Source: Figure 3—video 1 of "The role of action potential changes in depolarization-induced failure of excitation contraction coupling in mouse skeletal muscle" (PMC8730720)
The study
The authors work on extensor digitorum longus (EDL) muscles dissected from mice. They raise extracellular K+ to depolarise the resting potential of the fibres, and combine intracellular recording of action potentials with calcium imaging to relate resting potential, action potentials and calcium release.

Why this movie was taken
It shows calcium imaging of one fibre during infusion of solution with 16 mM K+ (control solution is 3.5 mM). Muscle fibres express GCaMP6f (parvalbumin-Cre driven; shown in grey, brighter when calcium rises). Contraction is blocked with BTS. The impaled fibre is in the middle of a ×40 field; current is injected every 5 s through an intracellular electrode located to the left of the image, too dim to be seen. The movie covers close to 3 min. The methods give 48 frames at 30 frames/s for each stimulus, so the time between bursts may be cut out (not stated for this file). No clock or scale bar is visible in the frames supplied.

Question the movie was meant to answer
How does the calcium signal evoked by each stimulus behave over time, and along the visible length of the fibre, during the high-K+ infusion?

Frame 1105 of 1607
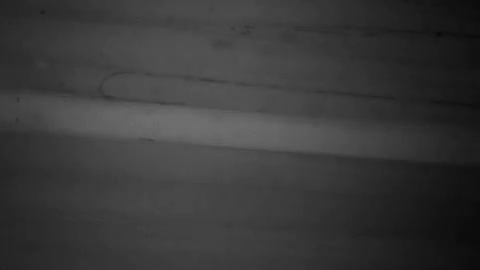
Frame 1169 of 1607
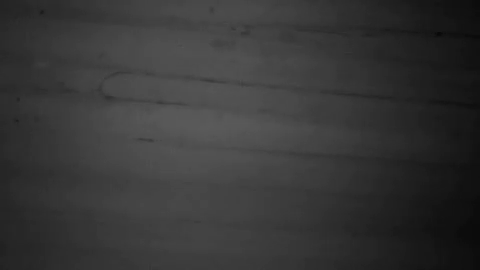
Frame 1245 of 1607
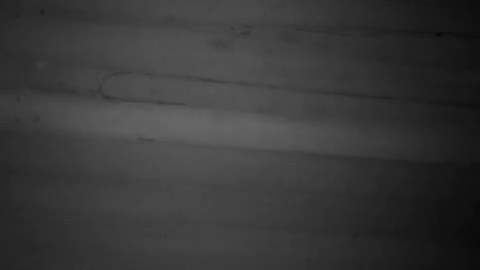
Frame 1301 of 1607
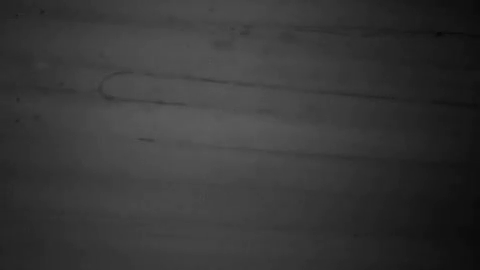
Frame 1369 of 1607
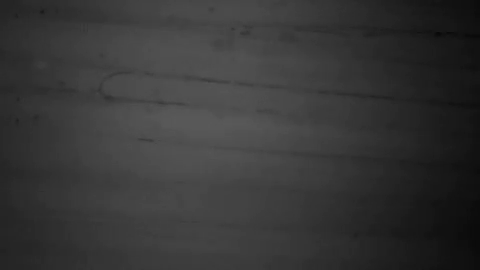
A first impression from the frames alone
The release profile has a plateau and a shoulder, not a smooth fall from the electrode. At 1192-1330 the fibre stays bright from the near side to about mid-field, then dims toward the far end. Near and middle keep pace at 1237 and 1330 while the far end collapses. Simple passive spread would give the strongest fall close to the electrode. Inference: either a spike regenerates over the first stretch and then dies, or Cav1.1's steep voltage dependence turns a gentle voltage gradient into a sharp calcium edge, or a K+ front or local membrane difference lies at mid-field. Indicator compression could also flatten the near part.

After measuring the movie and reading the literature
Failing muscle calcium signal ends in retreating edge
In one muscle fibre losing excitability in high potassium, the calcium flash stays nearly level over the half nearer the stimulating electrode and then falls over a shorter stretch, and that fall moves back toward the electrode as the flash fades.

When high potassium depolarises a muscle fibre, its action potentials shrink and stop travelling. The first reader saw that near failure the calcium flash stays level to mid-field and then drops. The cause is untested: no voltage was recorded along this fibre, distances are in pixels, there is one fibre and no second movie.

The shape is there, with limits. I divided each late flash by earlier flashes of the same fibre. In 8 of 8 events from 1189 to 1516 the fall beyond x=265 is steeper than in the near half. A sigmoid clearly beats a smooth Gaussian fall in 4 of 8 (1282-1423), weakly in 3, and loses in 1, 1237. Beating an exponential, which I first relied on, proves little, because early uniform events do that too. The near half is truly flat only at 1330; it slopes gently down in later events. The far end does not collapse at 1237 (0.67 of near); it does at 1282 and 1330 (0.35, 0.24).

The edge recedes in 6 of 7 steps, from x=335 at 1282 to 242 at 1516, while the plateau sinks from 0.68 to 0.14. 

Three simple explanations fit poorly. Indicator saturation cannot flatten a signal that these pixels had exceeded two- to threefold. A fixed boundary does not move. Passive spread matched 0 of 360 settings at 1282-1375, though it matched 1, 7 and 6 settings at 1423, 1468 and 1516, so it stays open for the last events. The likeliest cause, by inference, is a small spike that regenerates for a stretch and dies, read through steep calcium release. My active models did not reproduce it, and a potassium or membrane gradient may contribute.

The source paper, PMC8730720, already holds most of this. The video legend describes shrinking toward the electrode. Figures 4D/F and 5B/D plot similar stepwise profiles with voltage, while Figure 6B shows more gradual ones. The text says small spikes release calcium locally without conducting and proposes a sodium-channel feedback loop. Local non-propagated release is also known in inexcitable fibres (PMC4743112). What remains new is a shape test and an edge track in one fibre. The observation is real and largely ordinary for this study.

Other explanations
Passive spread of the pulse plus steep release (about 18%). In a rough model at 1000 nA or less, 0 of 360 parameter sets match the profile at 1282, 1330 or 1375, 1 of 360 matches 1423, 7 match 1468 and 6 match 1516. In the coarser scan the best passive near part, mid/near 0.84, came close. So it is disfavoured for 1282-1375 and open for the last events. Steep release alone does make a shoulder at large currents. The parameters are guesses.

Moving K+ or resting-potential gradient, or local membrane difference (about 12%). Failure is asymmetric about the electrode in Figures 5B and 6B. A fixed boundary does not fit an edge moving about 90 px. Resting light gives no clear front, but is a poor voltage proxy.

Indicator compression (under 5% as the cause). The level part at 1330-1423 is 0.57-0.32 of signals the same pixels gave before. The paper itself says saturation cannot be ruled out; cooperativity may sharpen the edge.

Light, focus, splice or display artefact (under 3%). Same-fibre normalisation, gamma and fibre-half tests.

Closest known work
PMC8730720 (opened, the source): nearest known; same phenomenon, proposed mechanism and plotted ROI profiles with voltage. Left as new: only the shape test and edge track for one fibre at x40.

PMC4743112 (opened, selected passages): inexcitable cultured mouse fibres show local, non-propagated calcium transients, also after TTX. Differs: field or focal external stimulation; no graded K+ depolarisation and no retreating edge in the passages read.

PMC7325937 (opened, selected passages): AP excitation and propagation failure with raised membrane conductance; no calcium profile there.

Riisager 2014 and Banks 2018, cited by the source, not opened.

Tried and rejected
Sigmoid-versus-exponential as proof of a plateau: rejected as non-specific, early events pass it too. Replaced by a Gaussian rival: clear in 4 of 8. dF/F0: U-shaped even early, from haze and vignette. Fixed mid-field edge: it retreats. K+ front from resting light: not seen clearly. Active cable models: first failed to spike, second gave profiles falling to a constant level; neither is support. Passive model: fails for 3 of 6 events, fits some settings for 3 of 6. First-frame ratios: unstable with sampling phase. Mid-field excess at 1189-1237: 5-8%, not relied on. Six searches found no other paper with this profile.

